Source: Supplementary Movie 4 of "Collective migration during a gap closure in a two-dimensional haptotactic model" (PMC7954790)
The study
The authors grow sheets of MDCK (dog kidney epithelial) cells on flat substrates coated with fibronectin, an adhesive protein, either as a gradient or uniformly. They film cell-free gaps in these sheets and test how the amount of fibronectin affects what the tissue does.

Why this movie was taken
It is a uniform-coating condition with a low fibronectin density (19 ± 3 ng/cm2), for comparison with a denser uniform coating and with gradients. For uniform coatings, cells were grown for 2 days around a circular PDMS stencil 200 µm in diameter, which was then gently removed to leave a gap. No drug treatment is stated for this movie. It is a single panel of label-free transmitted light (the paper names DIC for a similar time-lapse), with no fluorescent marker. The printed clock runs from 0.026 to 328.560 min over 110 frames, about 3 min per frame (the methods state 2 min). Scale bar 100 µm.

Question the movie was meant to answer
How do the gap and the cells around it change over time on a uniform, low-density fibronectin coating?

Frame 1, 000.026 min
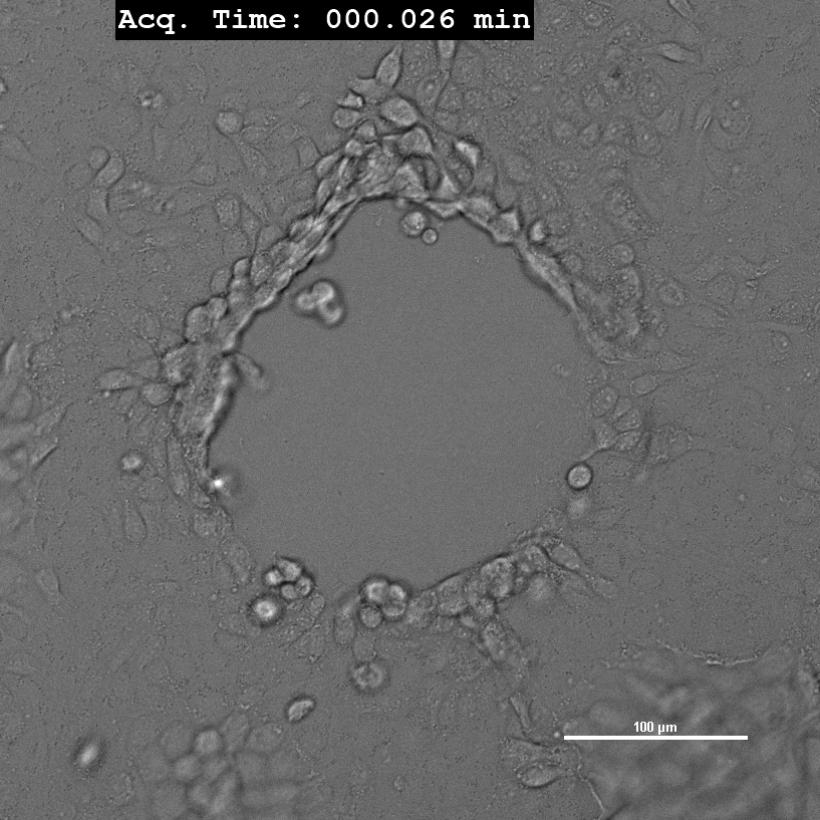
MDCK cells form an epithelial sheet by joining neighbours through E-cadherin junctions and gripping the fibronectin beneath them through integrins. In such sheets, cells facing a gap are known to close it in two ways: they crawl in on lamellipodia that need matrix to pull on, and they tighten a contractile actomyosin cable running from cell to cell along the edge. The same contractility can also pull the sheet back if its grip on the substrate is too weak. With sparse, uniform fibronectin, the experiment tests which of these forces wins.

At this point the gap is open and close to the stencil's 200 µm width, and no cell has spread broadly across it. The margin is uneven. Along the upper and left rim, cells are crowded, thick and stretched parallel to the edge, which suggests tension along the border or crowding against the former stencil wall; actin is unlabelled, so a cable is only a guess. On the right and lower left, the border cells lie flatter and the margin is thin. Rounded single cells and clusters in the gap and at its rim are poorly attached, probably dying or dislodged when the stencil was removed. Toward the lower right, an out-of-focus mass of cells sits above the focal plane, possibly a dome or lifted sheet.

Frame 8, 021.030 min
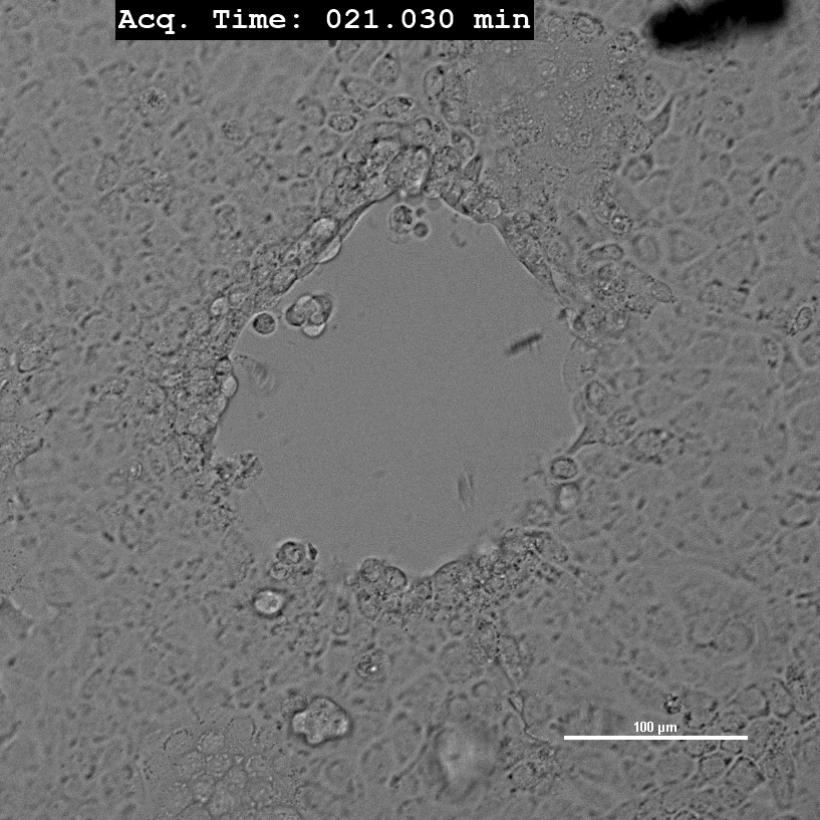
The sheet starts to close the gap, which narrows from about 200 to 188 µm across and by a similar amount from top to bottom, roughly 0.25 µm/min per edge. The thick, crowded border cells appear to relax and spread. The advance looks larger on the right than on the left, but a leftward shift of about 4 µm, shared by the far sheet on both sides, exaggerates that difference. A thin, smooth-edged sheet of cytoplasm on the right flank is probably a lamellipodium, so the cells there may be finding enough fibronectin to pull on. The upper margins form taut, smooth arcs between neighbouring cells, as a contractile actomyosin cable would produce. This mixture suggests that crawling and tension act on different stretches. Focus also shifts, exaggerating the flattening and revealing polygonal cells farther back, so their outlines are not evidence of remodelling.

A rounded cell appears beside the upper-left rim around 15 min, either shed from the border or drifting in. The lower-right mass resolves into polygonal cells by about 6 min and lies flat with its neighbours by 9 min. It was therefore part of the sheet, probably a fluid-filled dome, as confluent epithelia form (PMC10690596), that drained or settled; focus changes alone explain it less well.

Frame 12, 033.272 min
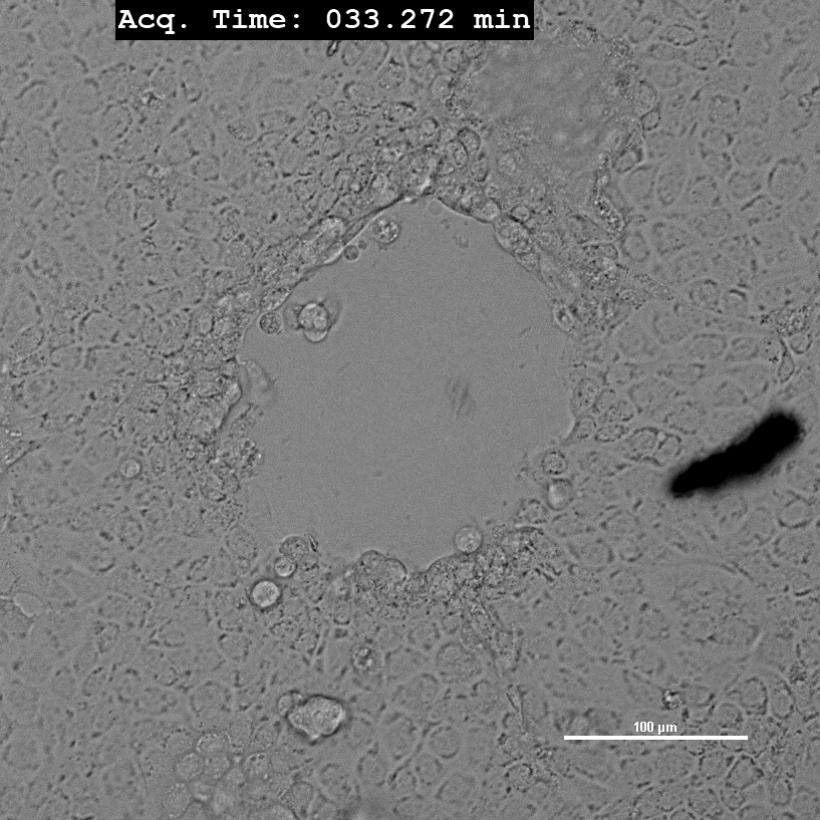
The sheet keeps narrowing the gap slowly, to about 180 µm across, with the lower and right borders advancing most visibly. At this rate, some 0.2–0.4 µm/min per edge, weak crawling on the sparse fibronectin, edge tension, or both would suffice. The right-hand lamella keeps its thin margin, and the upper margins keep their taut arcs.

The thin, translucent flap on the left rim is probably not a spreading border cell. It has hung there from the first frame, hinged at one end, and its free part swings and turns edge-on between frames, so it is more likely a loose shred of membrane, matrix or dying cell left after stencil removal. Just below it, a streaked flake drifts across the gap, reaches the rim by about 30 min and lodges in the notch; this is arriving debris, not new cytoplasm.

Small rounded cells near the top shift along the rim, so they are loosely held; the larger cluster shows a thin skirt and may be attaching. As focus changes at about 30 min, the basal sheet sharpens while nuclei in the upper-right patch, sharp until then, blur. That patch therefore lies off the plane of the sheet, perhaps as a fluid-filled dome, which MDCK sheets form by pumping ions and water basally.

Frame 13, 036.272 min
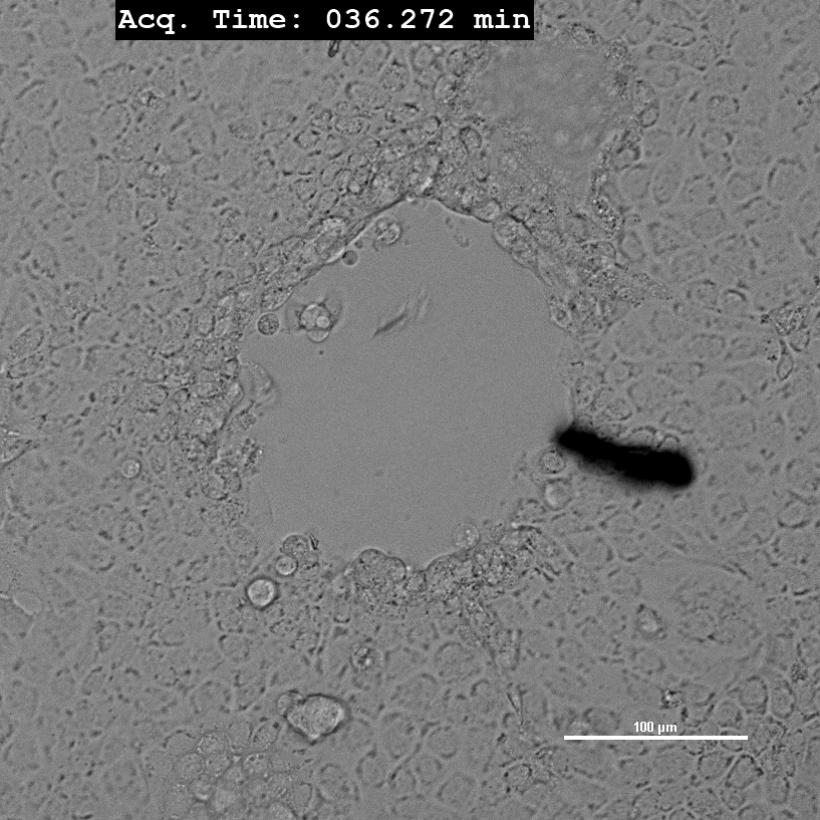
The border cells gain too little in these three minutes to measure, as expected for a sheet advancing some 0.2–0.4 µm/min at each edge. The lower and right margins continue the slow inward creep of the preceding half hour, so the lack of a visible step does not mean that closure has stopped.

The loose flap on the left still hangs from its hinge and changes only in tilt, and the flake in the notch below stays lodged against the rim. Neither reports grip on the fibronectin. The thick border cells behind them are the true margin there.

The upper margins keep their taut arcs, so any tension there is largely balanced by adhesion and by pull from the sheet behind. Drifting debris now hides part of the right flank. The cluster inside the gap stays in place and keeps its thin skirt, consistent with weak attachment, while its rounded bodies shift slightly.

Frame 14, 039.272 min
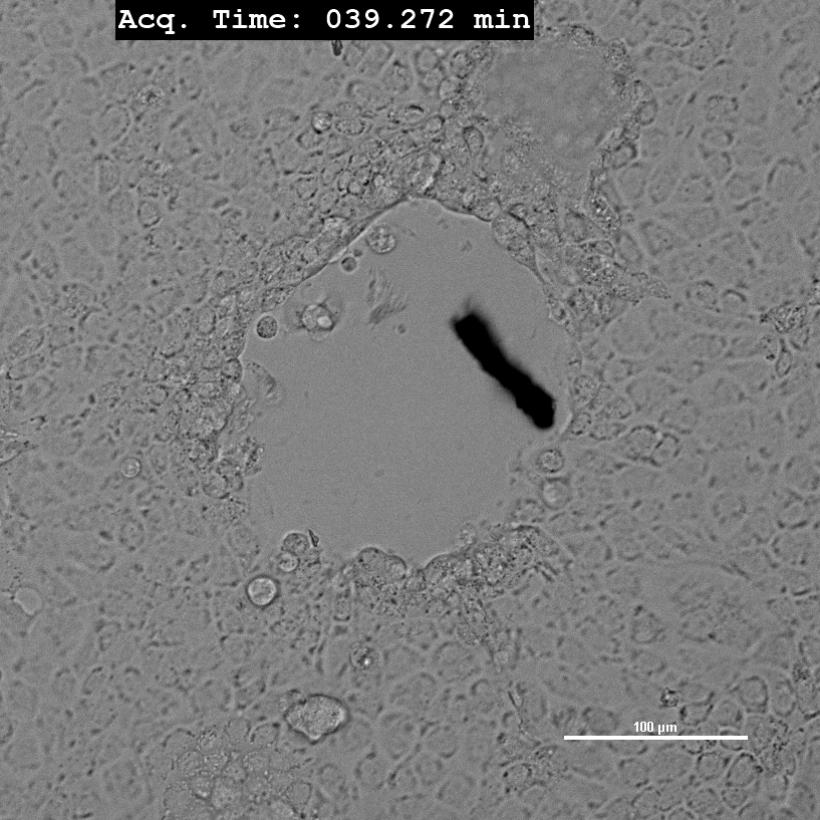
The sheet advances too slowly for net closure to show in these three minutes, about 1 µm per edge at the recent rate. The dark floating debris has drifted off the right flank and into the opening, uncovering border cells there that have not retracted. Their thin margin remains beside the flat sheet, so the cells keep their forward hold while the sheet behind resists them.

On the left, the loose flap tilts and narrows without the rim beside it moving, which fits a hanging shred stirred by the medium rather than a cell spreading. A second streaked flake drifts through the gap near the cluster. The upper border keeps its smooth arcs, consistent with steady tension that shortens the edge only slowly, if at all.

The rounded cell beneath the upper rim shifts a few micrometres while the border next to it stays still, so it is probably loosely held. Another rounded cell becomes distinct over the sheet at upper left; it could have drifted in, been extruded or come into focus.

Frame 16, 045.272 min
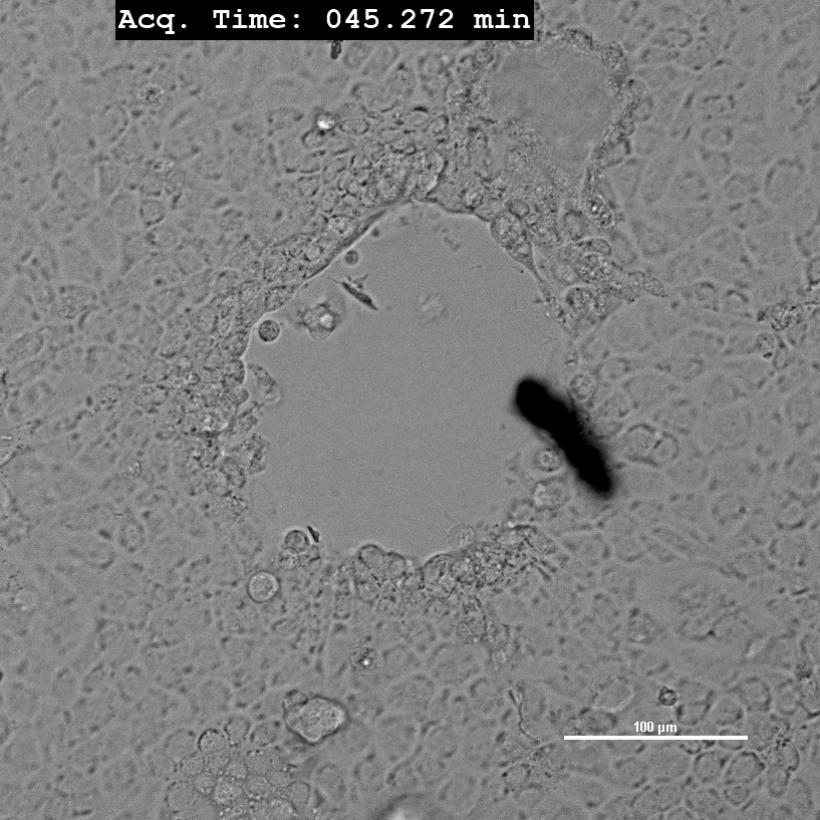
The sheet creeps inward by only a micrometre or two per edge over these six minutes, close to the limit of measurement. Since the start, though, these small steps have narrowed the opening from about 200 to some 170–175 µm across. At the lower right, the flat border cells keep a thin, irregular front that may have gained a few micrometres, probably by lamellipodial spreading.

The upper-left rim keeps its straight, taut line, and a border cell at the upper right tapers along the edge. Both fit tension running along the margin, but any tightening of the opening is slow, so most of the load is probably carried by adhesion and the sheet behind. The loose flap still swings from the left rim.

The rounded cell beneath the upper rim blurs, then is gone from its place, confirming that it was barely attached. The skirted cluster stays put, so it probably has real contact with the substrate; the dark splinter beside it is debris that drifted in and settled. Focus has shifted, so the sharper cell patch at lower left and narrower-looking upper-right patch are not evidence of remodelling.

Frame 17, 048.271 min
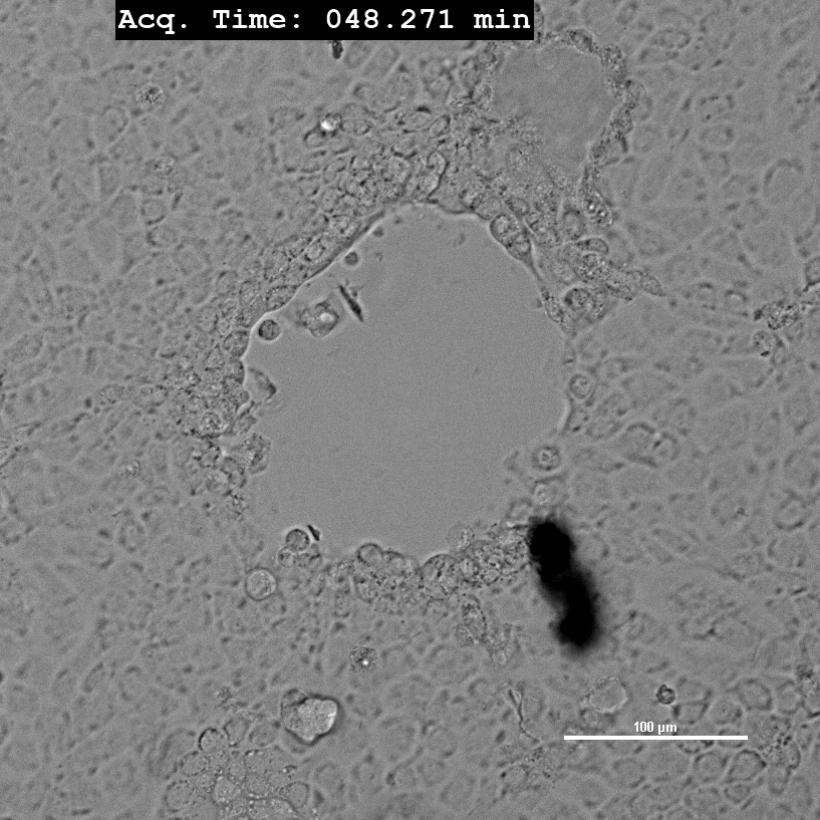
The sheet shows no measurable net closure over these three minutes, in keeping with its slow creep. Border cells on the right flank, uncovered as the floating debris moves down the rim, form a smooth, inward-curving margin between two rounded neighbours. A bowed edge like this is what a tense border makes when it is held at a few anchor points, so the sheet there may grip the sparse fibronectin only in places; a thin lamella with a smooth front would look similar.

Just below, a flat cell keeps its thin, pointed protrusion in the gap without clearly extending it, which suggests local adhesion but little forward traction. The hanging flap on the left tilts and darkens along its edge while the rim behind it stays put, so this is the loose shred turning, not border cells pulling back. The upper arcs and the skirted cluster hold their places, and a faint, out-of-focus body over the gap is gone, so it was probably floating.

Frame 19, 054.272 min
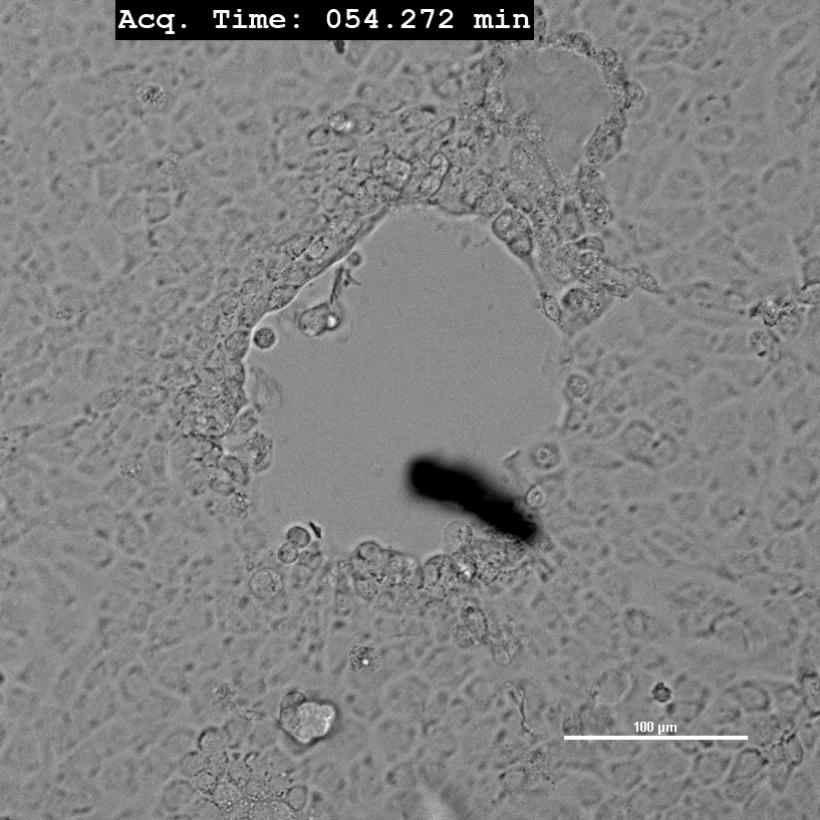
The right flank gives a small inward gain: several border cells, including the rounded ones, shift about 2–3 µm toward the opening while the sheet behind hardly moves. The inward-curving margin there straightens slightly. Crawling on the sparse fibronectin, or release of a weakly held cell under border tension, could each do this, and the step continues the slow creep of this edge.

On the left, the hanging flap swings back face-on and looks broad and thin again within six minutes, its free edge repeated in faint parallel lines as if it moved during the exposure. The margin beside it does not move. This supports a loose shred rather than cytoplasm spreading and retracting.

At the lower rim, a pale, rounded body about 15 µm wide becomes distinct, possibly a swelling or blebbing dying cell, or one coming into focus. The cluster in the gap reshapes and its skirt fades, making firm attachment less likely, while the dark splinter of debris swings between it and the rim. The upper arcs hold without obvious tightening.

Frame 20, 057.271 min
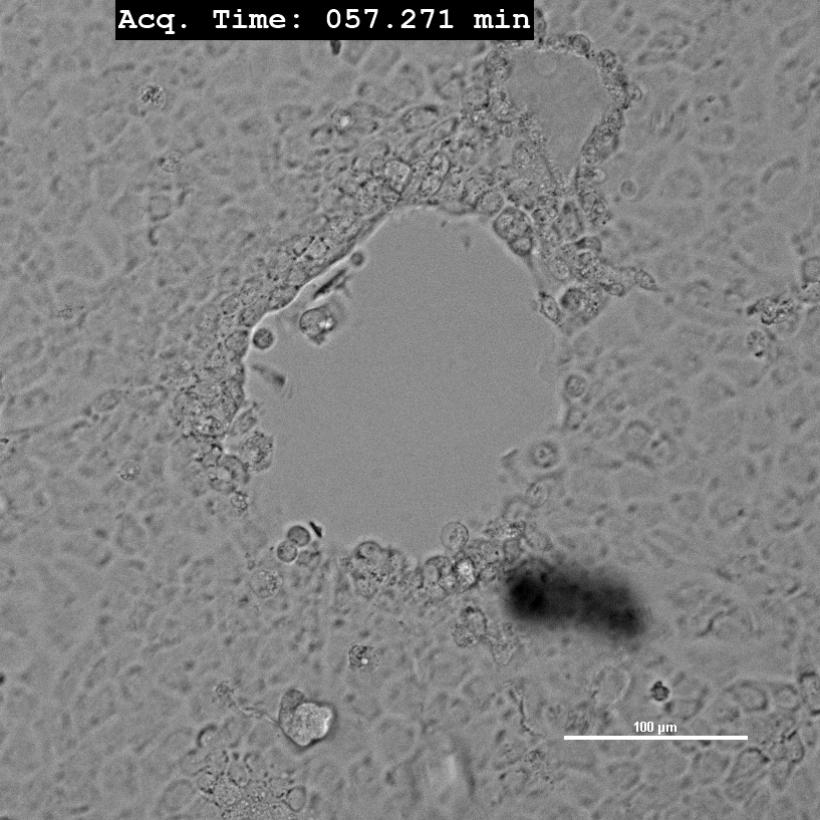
The sheet shows no measurable net closure over these three minutes, and the border itself is nearly quiet. What changes most is loose material. On the left, the hanging flap turns edge-on and appears as a narrow, dark, pointed sliver, while the rim behind it stays put; a thin shred rotating about its hinge would do this, so it gives no evidence about lamellipodia or their grip.

As the floating debris leaves the lower-right rim, it uncovers rounded, granular border cells with no broad lamella ahead of them; they are probably weakly spread or damaged. The pale, rounded body beside them keeps its size and place and shows granules inside, so it is more likely a rounded cell than a rapidly expanding bleb.

The cluster in the gap rounds up further, consistent with loose attachment. The dark splinter beside it has swung round to lie along the upper-left rim; it is settled debris, not a piece of the cluster. The upper arcs hold without obvious tightening, and the right flank shows at most a slight advance.

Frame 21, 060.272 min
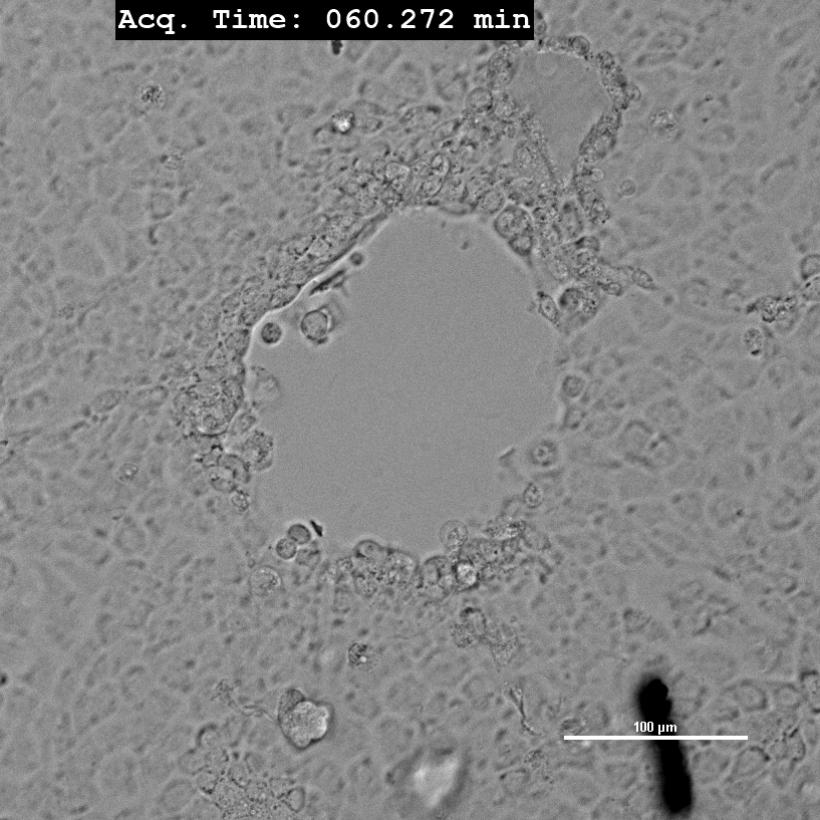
The sheet again advances too little to see in three minutes, but the slow creep has added up: since about 33 min the opening has narrowed by some 10 µm across and 15 µm from top to bottom, about 0.2–0.3 µm/min per edge. Weak crawling and border tension therefore have been outpulling the sheet behind all along, only slowly. On the left, the hanging flap swings face-on again and looks pale and rounded, with no change in the rim.

The rounded cell just above the flap shifts about 5 µm away from a stationary rim, so it is loosely held. At the lower right, the departing debris uncovers a continuous, flat sheet behind the granular border cells, so any damage or poor spreading appears confined to the margin. The thin protrusion there and the taut upper arcs hold their places.

The upper-right patch now has an almost featureless interior and a rim of crowded cells, and looks like a second hole. However, nuclei in a continuous layer were plain there during the first half hour, and blurred only when focus changed. A raised dome with its top out of focus fits better, unless those cells have since pulled away.

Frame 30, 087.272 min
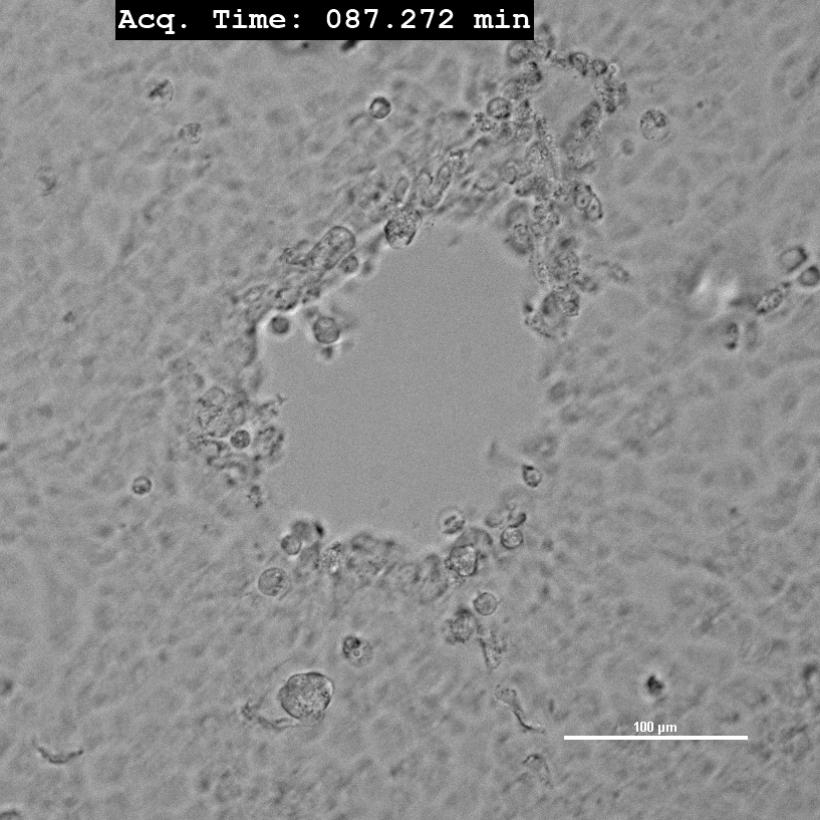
The sheet continues its slow gain: the gap narrows by about 10–20 µm across and somewhat less from top to bottom, with borders moving in from opposite flanks. This is gradual and mostly without a broad, sustained lamella, suggesting that weak crawling and border tension together are slowly outpulling the sheet behind. Rows well behind the right and left borders also begin to draw slightly toward each other, so pull may be starting to reach deeper into the sheet. Exact edge positions are uncertain because focus drifts away from the basal layer. On the left, the hanging flap turns edge-on once more and then is no longer seen after about 70–75 min, detached or lost to focus, while the crowded margin behind it moves in.

The raised patch at upper right shrinks proportionally more, its pointed lower end filling as the flanking cells converge. A dome losing fluid while tissue is drawn in around it could do this; without a side view, true height is unknown.

Several rounded cells become distinct over the sheet and rim, some within one or two frames. They may be extruded or dying cells, settled floaters, or cells brought into focus. The cluster in the gap persists without spreading.

